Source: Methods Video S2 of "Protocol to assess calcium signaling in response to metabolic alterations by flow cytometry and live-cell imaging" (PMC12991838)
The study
A methods paper on measuring calcium signals in cells, mainly macrophages, kept in different nutrient conditions. The main readout is flow cytometry; live imaging is used to follow individual cells over time.

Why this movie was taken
It is an example of the live-imaging part. Mouse bone marrow-derived macrophages were kept for 48 h in physiological glucose (5.5 mM, left panel) or elevated glucose (11 mM, right panel), then loaded with Cal-520 AM, a cytosolic dye that is brighter when calcium is higher. In the protocol, cells are detached and replated on glass before loading. Ionomycin, a calcium ionophore (1 µg/mL), was added after 30 s; the protocol adds it as liquid pipetted into the well. A "+ ionomycin" label appears in the frames. Epifluorescence, one image per second, 60 frames, played at 5 frames per second. Colour is the Fire lookup table (dark blue low, through purple, red and orange, to white high), showing relative, not absolute, calcium. Scale bar 30 µm. Which of the paper's two microscopes was used is not stated.

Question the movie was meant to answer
How does the calcium signal in individual cells behave before and after ionomycin is added, and does it differ between the two glucose conditions?

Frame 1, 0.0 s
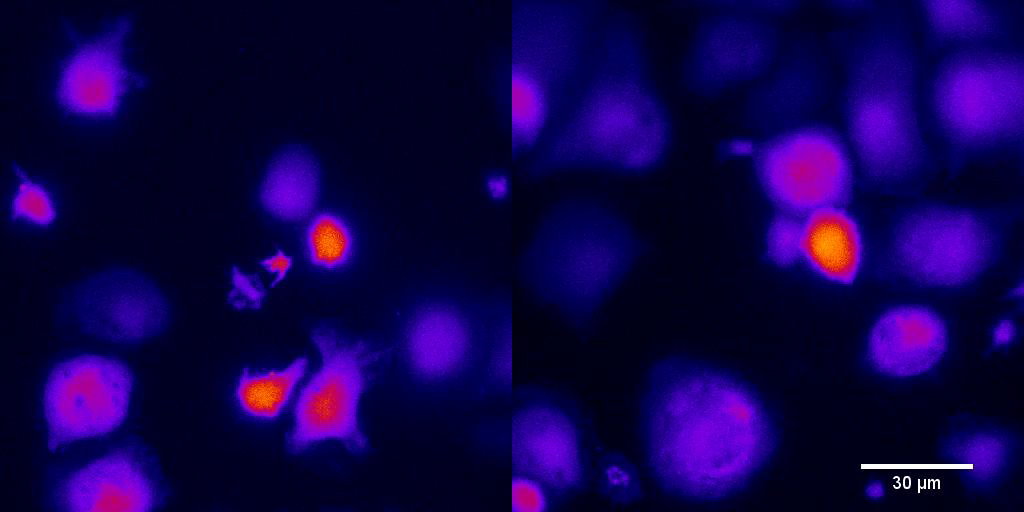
These are mouse bone marrow-derived macrophages, phagocytes that use cytosolic calcium to steer migration, engulfment and cytokine release. Resting macrophages typically hold cytosolic calcium near 100 nM, about ten-thousandfold below the medium, because plasma-membrane pumps export it and SERCA loads it into the ER; when stores empty, STIM sensors open Orai channels to let more in. Ionomycin will bypass receptors by carrying calcium across membranes, releasing stores and admitting external calcium. The response therefore tests what the cells' stores, entry routes and pumps can do after 48 h in 5.5 or 11 mM glucose.

Before ionomycin, the cells are probably at rest, though a single frame cannot exclude spontaneous transients. Most have low to moderate Cal-520 signal, while a few small, compact cells in both conditions are much brighter. Some may have higher calcium, perhaps from stress after replating, but Cal-520 is single-wavelength, so thickness and dye loading also count; the brighter cell centres probably reflect thickness. Thin spiky processes on several 5.5 mM cells suggest attachment and spreading, and dark spots within some cells are probably vesicles excluding dye. Many 11 mM cells are blurred, lying out of focus, so baseline brightness cannot yet show a glucose effect; each cell's change from its own baseline will be more informative.

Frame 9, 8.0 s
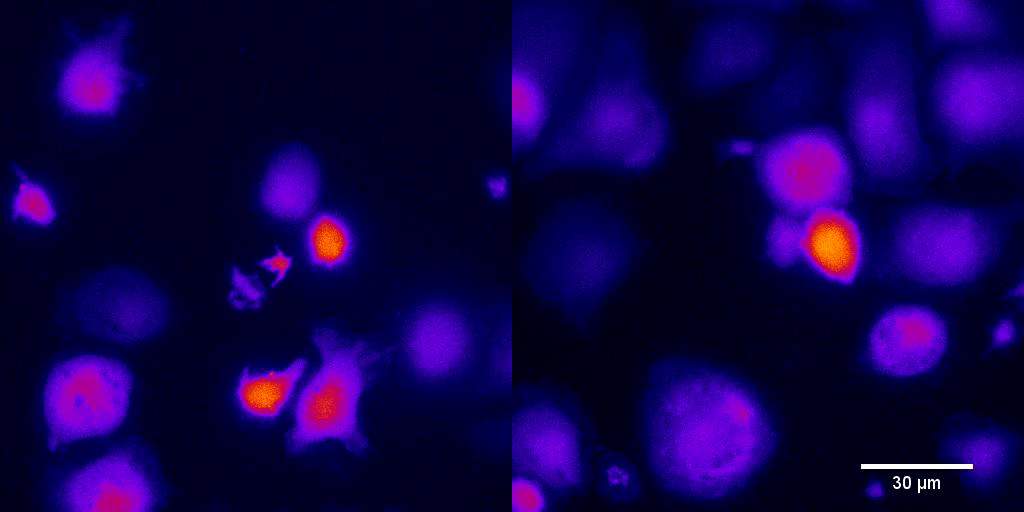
The macrophages hold cytosolic calcium steady in both glucose conditions, with no visible transient in any cell and no wave passing between touching neighbours over these 8 s. A flat signal means that calcium leaking in from the medium and ER is being matched by the plasma-membrane pumps and SERCA, which supports the earlier reading that the cells are at rest. Macrophage oscillations can have periods of tens of seconds or longer, so this window cannot rule out slow spontaneous activity.

The small bright cells also stay at their own level, so they were not caught at the peak of a brief spike. They either hold a sustained higher calcium or, just as plausibly, are thicker or more heavily loaded with Cal-520. The cells keep their outlines and processes, and their signal does not visibly fade, giving each a stable baseline against which to judge its ionomycin response.

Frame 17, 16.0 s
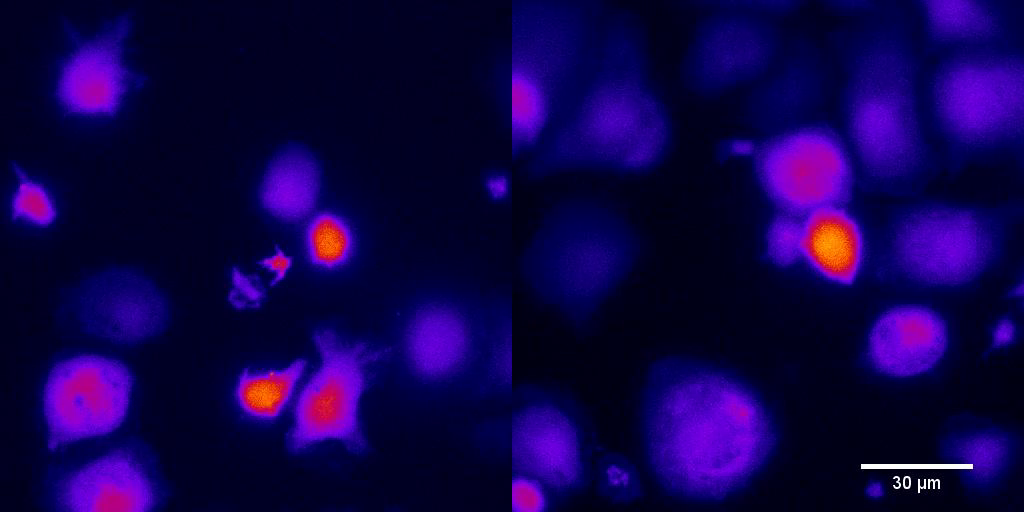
The macrophages in both glucose conditions are still holding cytosolic calcium near their own set points. No cell fires a transient, and no signal spreads between touching neighbours, so leak and pumping stay balanced through 16 s without ionomycin. The largest drift noticed is in the large round 5.5 mM cell with the dark vesicles, which brightens by about 5% from 12 s, while the spread cell beside a compact bright one dims by about 2%. Changes this small and slow cannot separate a real calcium drift from dye bleaching, a subtle change in cell thickness or a slight change in focus.

The compact bright cells remain high in both conditions, which makes a brief spontaneous spike still less likely but does not separate raised calcium from greater thickness or dye load. Their signal is not at the top of the display range, so a further rise could still show. If they respond to ionomycin, that would suggest they keep a calcium gradient across intact membranes and are not simply leaky, dying cells.

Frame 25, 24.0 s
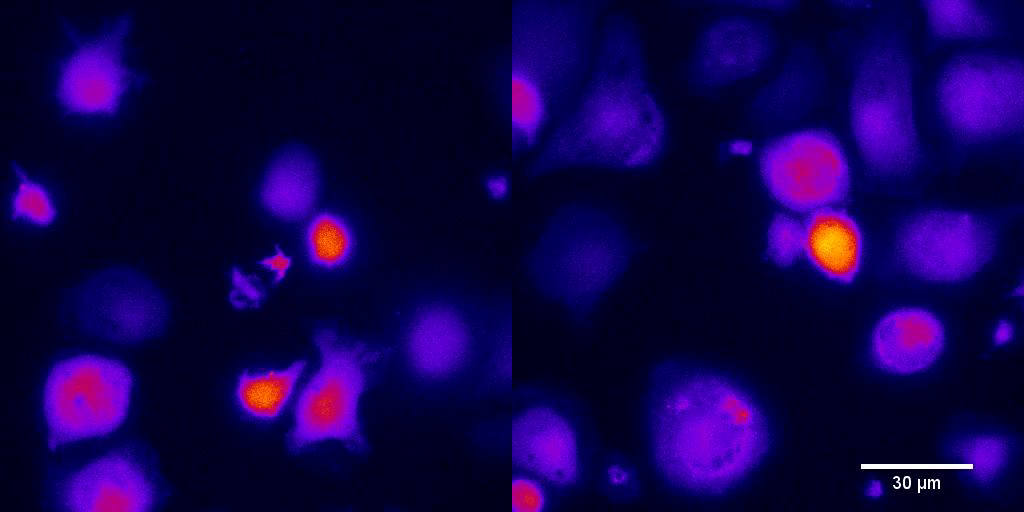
The macrophages are probably still at rest, with no convincing calcium transient in either glucose condition. Most 5.5 mM cells stay at their set points. The exception is the large round one, whose slow brightening continues to about 12% above its starting level by 23 s and then stops. Its dark vesicles blur over the same period, so a change in the cell's shape or height fits at least as well as a slow calcium rise.

In the 11 mM cells, edges and vesicles sharpen together between 21 and 23 s, and the compact bright cell brightens at its centre as its blurred margin shrinks. That is a focus shift: a calcium rise would not sharpen cell outlines all at once, and ionomycin is not yet due. These cells' baselines should therefore be taken from after the shift.

The sharper view shows the large 11 mM macrophage packed with round, dye-excluding vesicles, probably endosomes, phagosomes or lipid droplets. Its small bright spots, which appear with the shift, are more likely dye trapped in organelles than local calcium release, since they persist. The oval cell's off-centre bright region is now better defined and may be the nucleus, where Cal-520 can enter and vesicles are absent, so thickness alone may not explain every bright centre.

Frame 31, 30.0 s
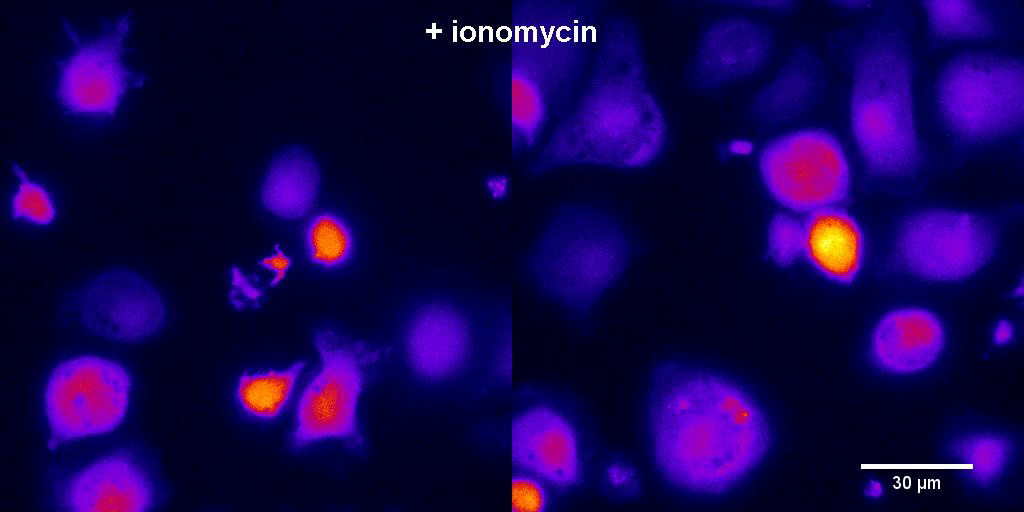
Ionomycin is probably now reaching the 11 mM macrophages as a group. Nearly every cell starts to brighten at 28-29 s and keeps climbing to 30 s, from about 4% above its own level at 23-26 s in a blurred cell to about a third in the cell beside the large vesicle-packed macrophage. The partly visible cell below that one rises even more at its centre. Separated cells and a small fragment join in, and the outlines are no crisper than at 24 s, so refocusing does not explain it; a drug arriving through the medium does. The faintest part of the rise comes one frame before the label, which appears at 29 s. That is within what pipetting and the alignment of two separate recordings could produce, although a mechanical response to the added liquid remains possible. The brighter centres may be nuclei or simply thicker cytoplasm, so they do not locate the calcium source.

The 5.5 mM cells are flat until 29 s and then gain about 6-15% at 30 s, as their edges and vesicles suddenly look crisper. The crisper vesicles suggest a small focus change from the added liquid, so this step may be refocusing, the first ionomycin response, or both. Uneven delivery means onset times alone cannot show a glucose effect.

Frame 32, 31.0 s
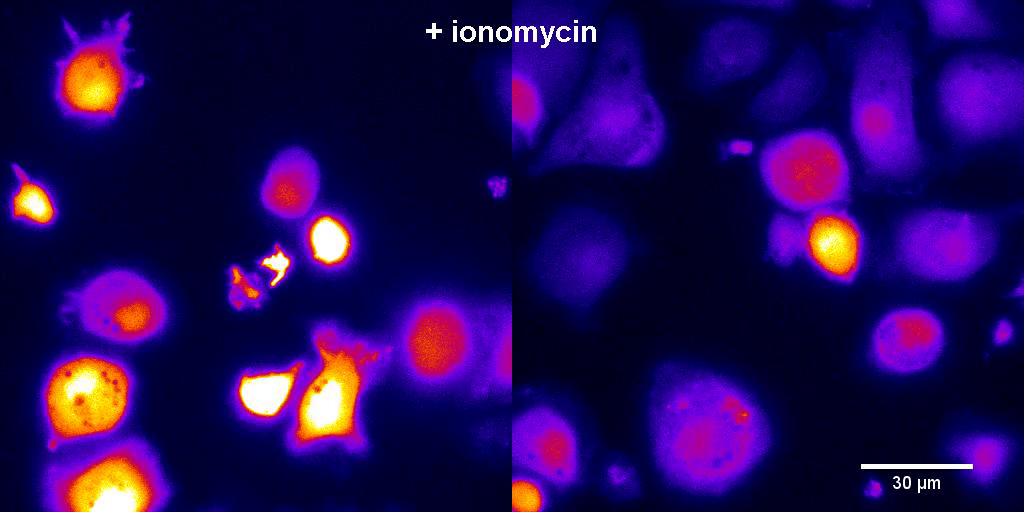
Ionomycin has now reached the 5.5 mM macrophages, and calcium floods their cytosol within about a second. Every clearly visible cell brightens at once, including isolated ones, which fits drug arriving through the medium rather than a signal passed between cells. Whole-cell signal reaches roughly 2 to 3.7 times baseline in the cells measured. Vesicles and processes also sharpen, but refocusing alone could hardly produce so large a rise. The calcium probably comes from both emptied stores and the medium, which Cal-520 cannot distinguish.

The compact bright cells jump too, so they had kept a calcium gradient and were not simply leaky. Several now reach the top of the display, hiding their true peaks. Two small, jagged fragments respond, suggesting they are membrane-enclosed, whereas a tiny isolated particle hardly changes and may have no gradient left to discharge. In the dim vesiculated cell, a sharply bounded off-centre region is brightest, probably the nucleus, which calcium enters through its pores.

The 11 mM cells began earlier but climb far more slowly. They continue the same steady rise without a pause, now about 7-53% above baseline. Starting first and rising slower argues against a simple late addition. Their drug may be building up gradually, or their calcium may be entering and leaving stores more slowly.

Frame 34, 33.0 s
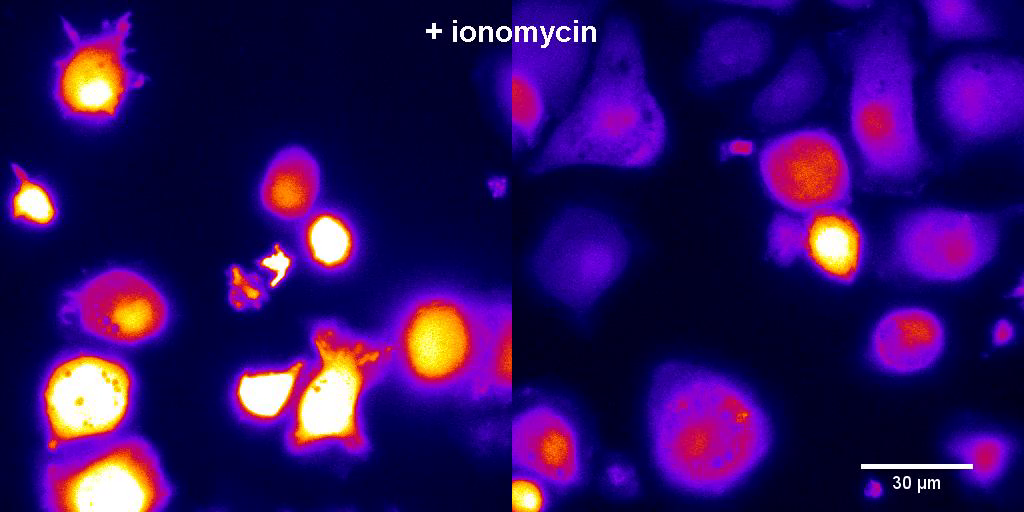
Ionomycin keeps loading the 11 mM macrophages with calcium. Nearly all have climbed steadily since 28-29 s and now stand about 20-100% above their baselines, including separated cells and a small fragment, without the change in outline a focus shift would bring. The climb is gradual, and only the compact cell and the partly visible cell below the large macrophage's neighbour reach the top of the display at their centres. The rise shows best in the bounded central or off-centre regions, probably nuclei, though greater thickness there would also amplify it.

The 5.5 mM cells are still climbing, so calcium entry and release continue to outpace the pumps, but most of their rise is already over. The rounded cell at the edge of this group gains nearly as much between 31 and 32 s as in its first second, and is still catching up with its saturated neighbours. Such staggering within one condition suggests that local drug arrival or each cell's own calcium handling shapes the timing. The 11 mM rise is slower rather than later, which weaker or more gradual exposure could explain as readily as altered calcium handling; saturation prevents comparing peaks in the brightest cells.

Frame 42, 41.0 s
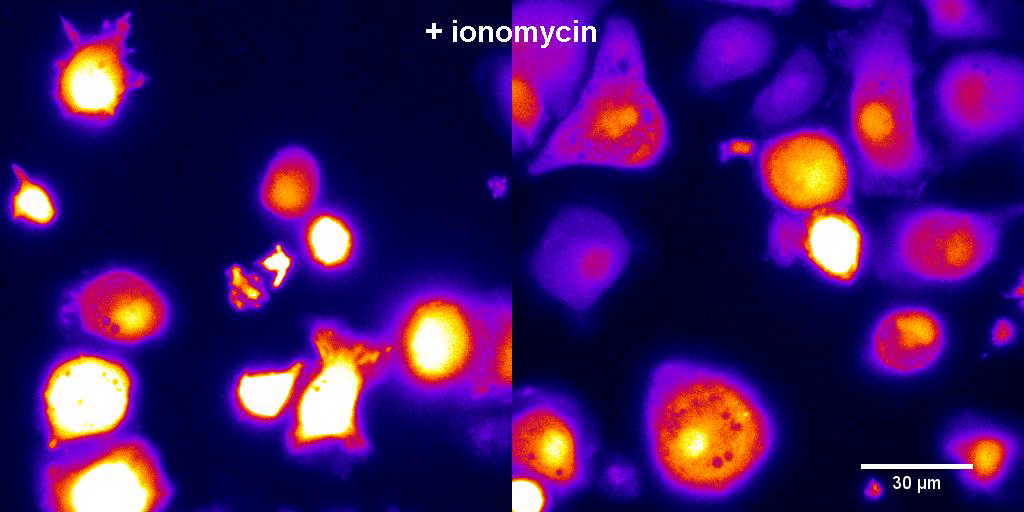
The 11 mM macrophages keep filling with calcium through 41 s, as ionomycin-driven release and entry continue to outrun the pumps. The rise slows in several cells after about 36 s, but the large vesicle-packed cell and the triangular one keep climbing. Their dye-excluding vesicles now stand out as dark holes against the brighter cytosol. In the large cell, the small bright spots lose their prominence as the cytosol catches up, which fits trapped dye better than local calcium release. The probable nuclei remain brightest, and dimmer cells also rise, though less, perhaps because they hold less dye. The compact bright cell's margin, smooth at 31 s, has become scalloped since about 37 s, probably with small blebs.

Most 5.5 mM cells have slowed to near a plateau. The spiky cell and the large round one still creep upward, and so do the oval and dim vesiculated cells, which lie below the display limit, so their slowing is not a display artefact. The rounded cell at the edge of the group has already stopped rising, at about 39 s. Entry and removal may be balancing, or Cal-520 may be nearing saturation. The three 5.5 mM cells that can be measured without clipping reach about 3 to 6 times baseline, against about 1.7 to 3.5 times in the 11 mM cells. The weaker, slower 11 mM climb could reflect gradual drug mixing as readily as glucose-altered calcium handling.

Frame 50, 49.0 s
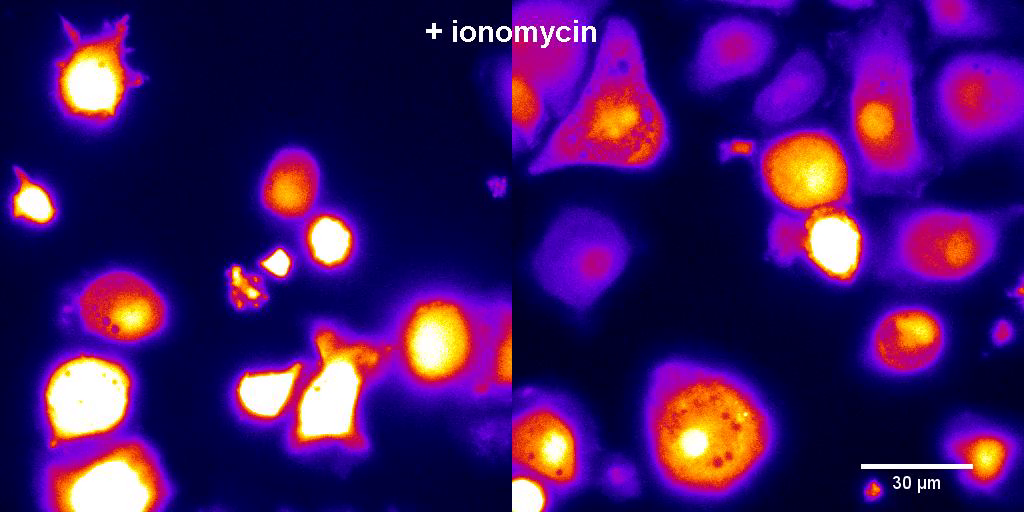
The macrophages in both conditions are now in a sustained high-calcium state, with none returning toward rest about 18 s after the 5.5 mM cells responded. Ionomycin probably keeps carrying calcium in as fast as pumps remove it, so the cells cannot end the signal as they would a receptor-driven transient. The oval and dim vesiculated 5.5 mM cells still creep up by about 3-5% over these 8 s, while the rounded cell at the edge of the group slips by about 4%.

The 11 mM cells are still rising, but more slowly. The probable nucleus of the large vesicle-packed cell reaches the display limit at about 44-45 s, the triangular cell and most dimmer cells gain, and the dim isolated cell is flat. A small fragment there has begun to dim. This continued drift fits gradual drug mixing or slower calcium handling.

Cell shape is now changing too. One bright 5.5 mM fragment has a tail that thickens, then pulls in between 46 and 48 s while the body stays in place, leaving it compact. Retraction by calcium-driven actomyosin fits better than tumbling, though loss of adhesion could contribute. In the elongated 5.5 mM cell, separate lobes of its processes thicken and merge into a smoother edge, without the whole cell shrinking. The scalloped margin of the compact 11 mM cell persists.

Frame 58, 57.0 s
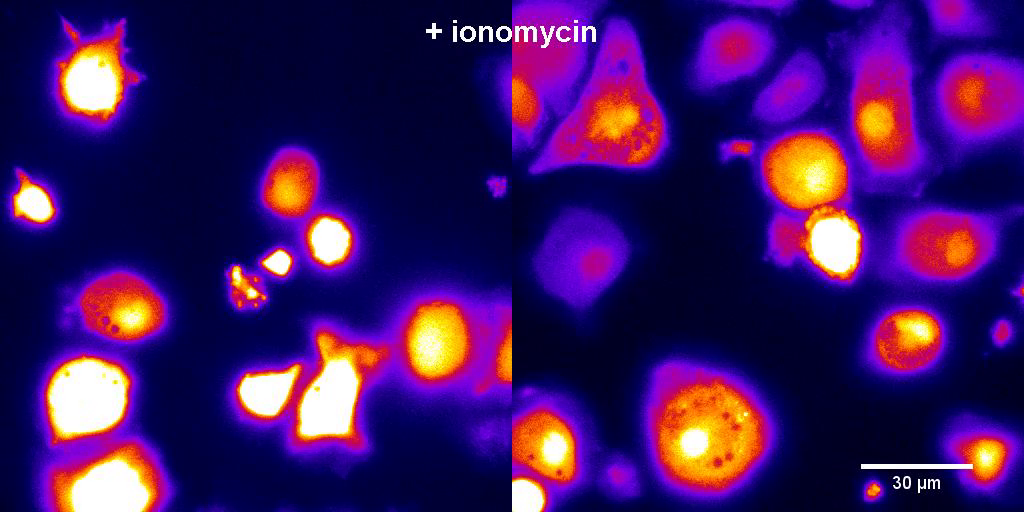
The macrophages stay in the high-calcium state in both conditions, and the 11 mM cells have diverged. The triangular, round and large vesicle-packed cells hold nearly steady, so calcium entry and removal are probably close to balance there, although a dye near saturation would look the same. The tall cell, the oval cell and several dim ones still gain about 10-16% between 49 and 57 s, so ionomycin is still winning over the pumps in them. One small 11 mM fragment dims by about 10%.

Among the 5.5 mM cells, only the rounded cell beside the saturated elongated one clearly declines, losing its brightest centre and about 9% of its signal since 39 s. The oval and dim vesiculated cells edge up over the same seconds. Pumps or mitochondria could be clearing some calcium from the rounded cell, but dye loss, bleaching or slight defocus could produce so small a drop. No cell returns toward baseline.

The compact 11 mM cell's scalloped margin has grown more prominent since 49 s, with rounded lobes that are probably blebs, where the membrane bulges away from the actin cortex. In a colon cancer line, another calcium ionophore enlarged blebs and prolonged their expansion [PMC7817837]. Blebs alone do not show that the cell is dying.

Display saturation and unmatched drug arrival still prevent a firm glucose comparison.

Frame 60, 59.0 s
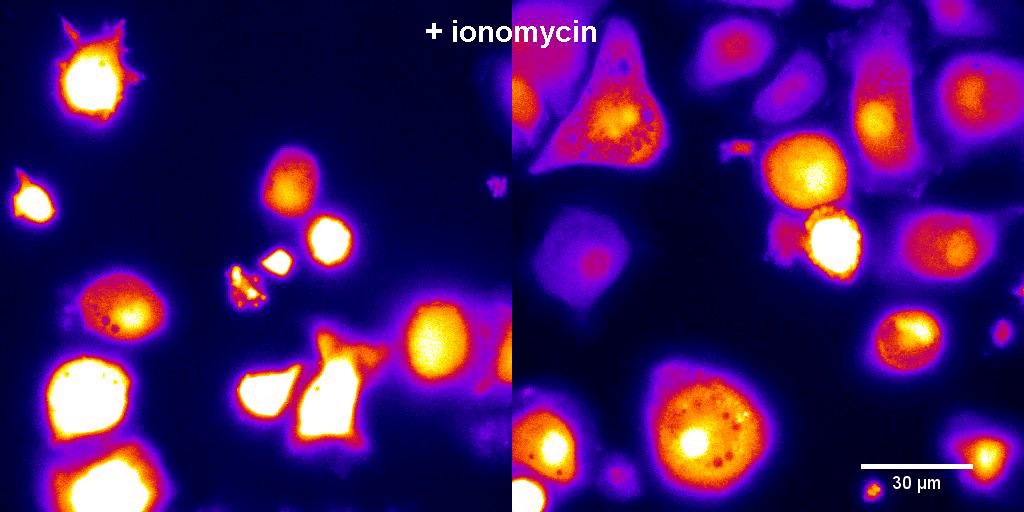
The macrophages end the movie still holding high cytosolic calcium in both conditions. Pumps have not restored rest about 28 s after the 5.5 mM cells responded, presumably because ionomycin keeps the membranes permeable to calcium. The rounded 5.5 mM cell continues its slight decline, but its neighbours do not follow. The 11 mM cells have not all reached a plateau: the tall cell and several dim ones gain another 4-5% in these 2 s, while the triangular cell is flat. Their vesicles and probable nuclei keep their contrast, with no sudden dye loss to suggest membrane rupture. The compact cell's lobed margin barely changes in 2 s, so any bleb growth is slow.

Overall, quiet baselines gave way to a sustained rise: abrupt in 5.5 mM, earlier by a second or two but much slower and proportionally smaller in 11 mM. A companion flow-cytometry study using the same ionomycin dose found a reduced response in 11 mM macrophages and traced it to depleted ER stores, with IP3-receptor leak and weaker SERCA [PMC12616019]. This movie points the same way, but drug mixing, dye load and display saturation could also produce it, and one field per condition cannot decide.

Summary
Resting macrophages keep cytosolic calcium low by balancing leak against plasma-membrane pumps and SERCA, which loads the ER. From 0 to about 27 s, neither condition showed a convincing calcium transient; the 11 mM changes at 21-23 s were a focus shift. Ionomycin carries calcium across membranes, probably drawing here on both the ER and the medium, though Cal-520 cannot separate these sources. In 11 mM, nearly all cells began a gradual rise together at 28-29 s and reached half of it at about 33-41 s. In 5.5 mM, cells stepped up slightly at 30 s and every clearly visible one jumped at 31 s, including isolated cells, so the drug rather than cell-to-cell signalling probably set the timing. Most neared a plateau by 41 s. Some 11 mM cells levelled off by about 49 s, while others were still climbing at 59 s. One rounded 5.5 mM cell lost about 10% after 39 s and one 11 mM fragment also dimmed, but no cell returned to baseline, so removal did not overcome the calcium load. The starting balance between leak and pumping had given way to sustained high calcium.

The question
The movie answers the first part clearly: individual macrophages go from steady baselines (0 and 24 s) to a sustained calcium rise after ionomycin (31, 49 and 59 s). Cells differ in rate and final brightness, and none recovers. It answers the glucose question only partly. The rise is abrupt in 5.5 mM and slower in 11 mM although it starts slightly earlier there, so the 11 mM cells are not simply late. At 41 s the three unclipped 5.5 mM cells stand at about 3-6 times baseline against 1.7-3.5 times in 11 mM, and fewer 11 mM cells saturate the display. A companion study found a reduced ionomycin response in 11 mM bone marrow-derived macrophages by flow cytometry and attributed it to depleted ER stores [PMC12616019], which agrees in direction. Drug mixing, focus, dye load and crowding could also explain the difference here, and saturation hides peaks. With one field per condition, this movie alone does not establish an effect of glucose.

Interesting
1. Sharply bounded bright regions, probably nuclei, stand out after ionomycin in several cells of both conditions (49 s). Calcium may enter through nuclear pores, but thickness or different dye behaviour could exaggerate the contrast. I am fairly confident of the location, less of the cause. A nuclear stain, confocal imaging and nuclear- and cytosol-targeted ratiometric sensors would test this.

2. Calcium loading is followed by shape changes. The compact 11 mM cell's margin is smooth at 31 s, scalloped by 37-41 s and more lobed by 57 s; a 5.5 mM fragment pulls in its tail at 46-48 s; and lobes on an elongated 5.5 mM cell merge. Calcium may weaken membrane-cortex attachment or drive contraction; another calcium ionophore enlarged blebs in a colon cancer line [PMC7817837]. Confidence is moderate for blebbing and retraction, low for mechanism. Membrane and actin markers, a viability dye, calcium-free medium and myosin inhibition would help.

3. Dye-excluding vesicles pack some macrophages in both conditions. They could be endosomes, phagosomes or lipid droplets; their presence is clear, but their identity and any link to glucose are uncertain. Dextran uptake, LAMP1 and lipid staining, counted across many fields, would distinguish them.

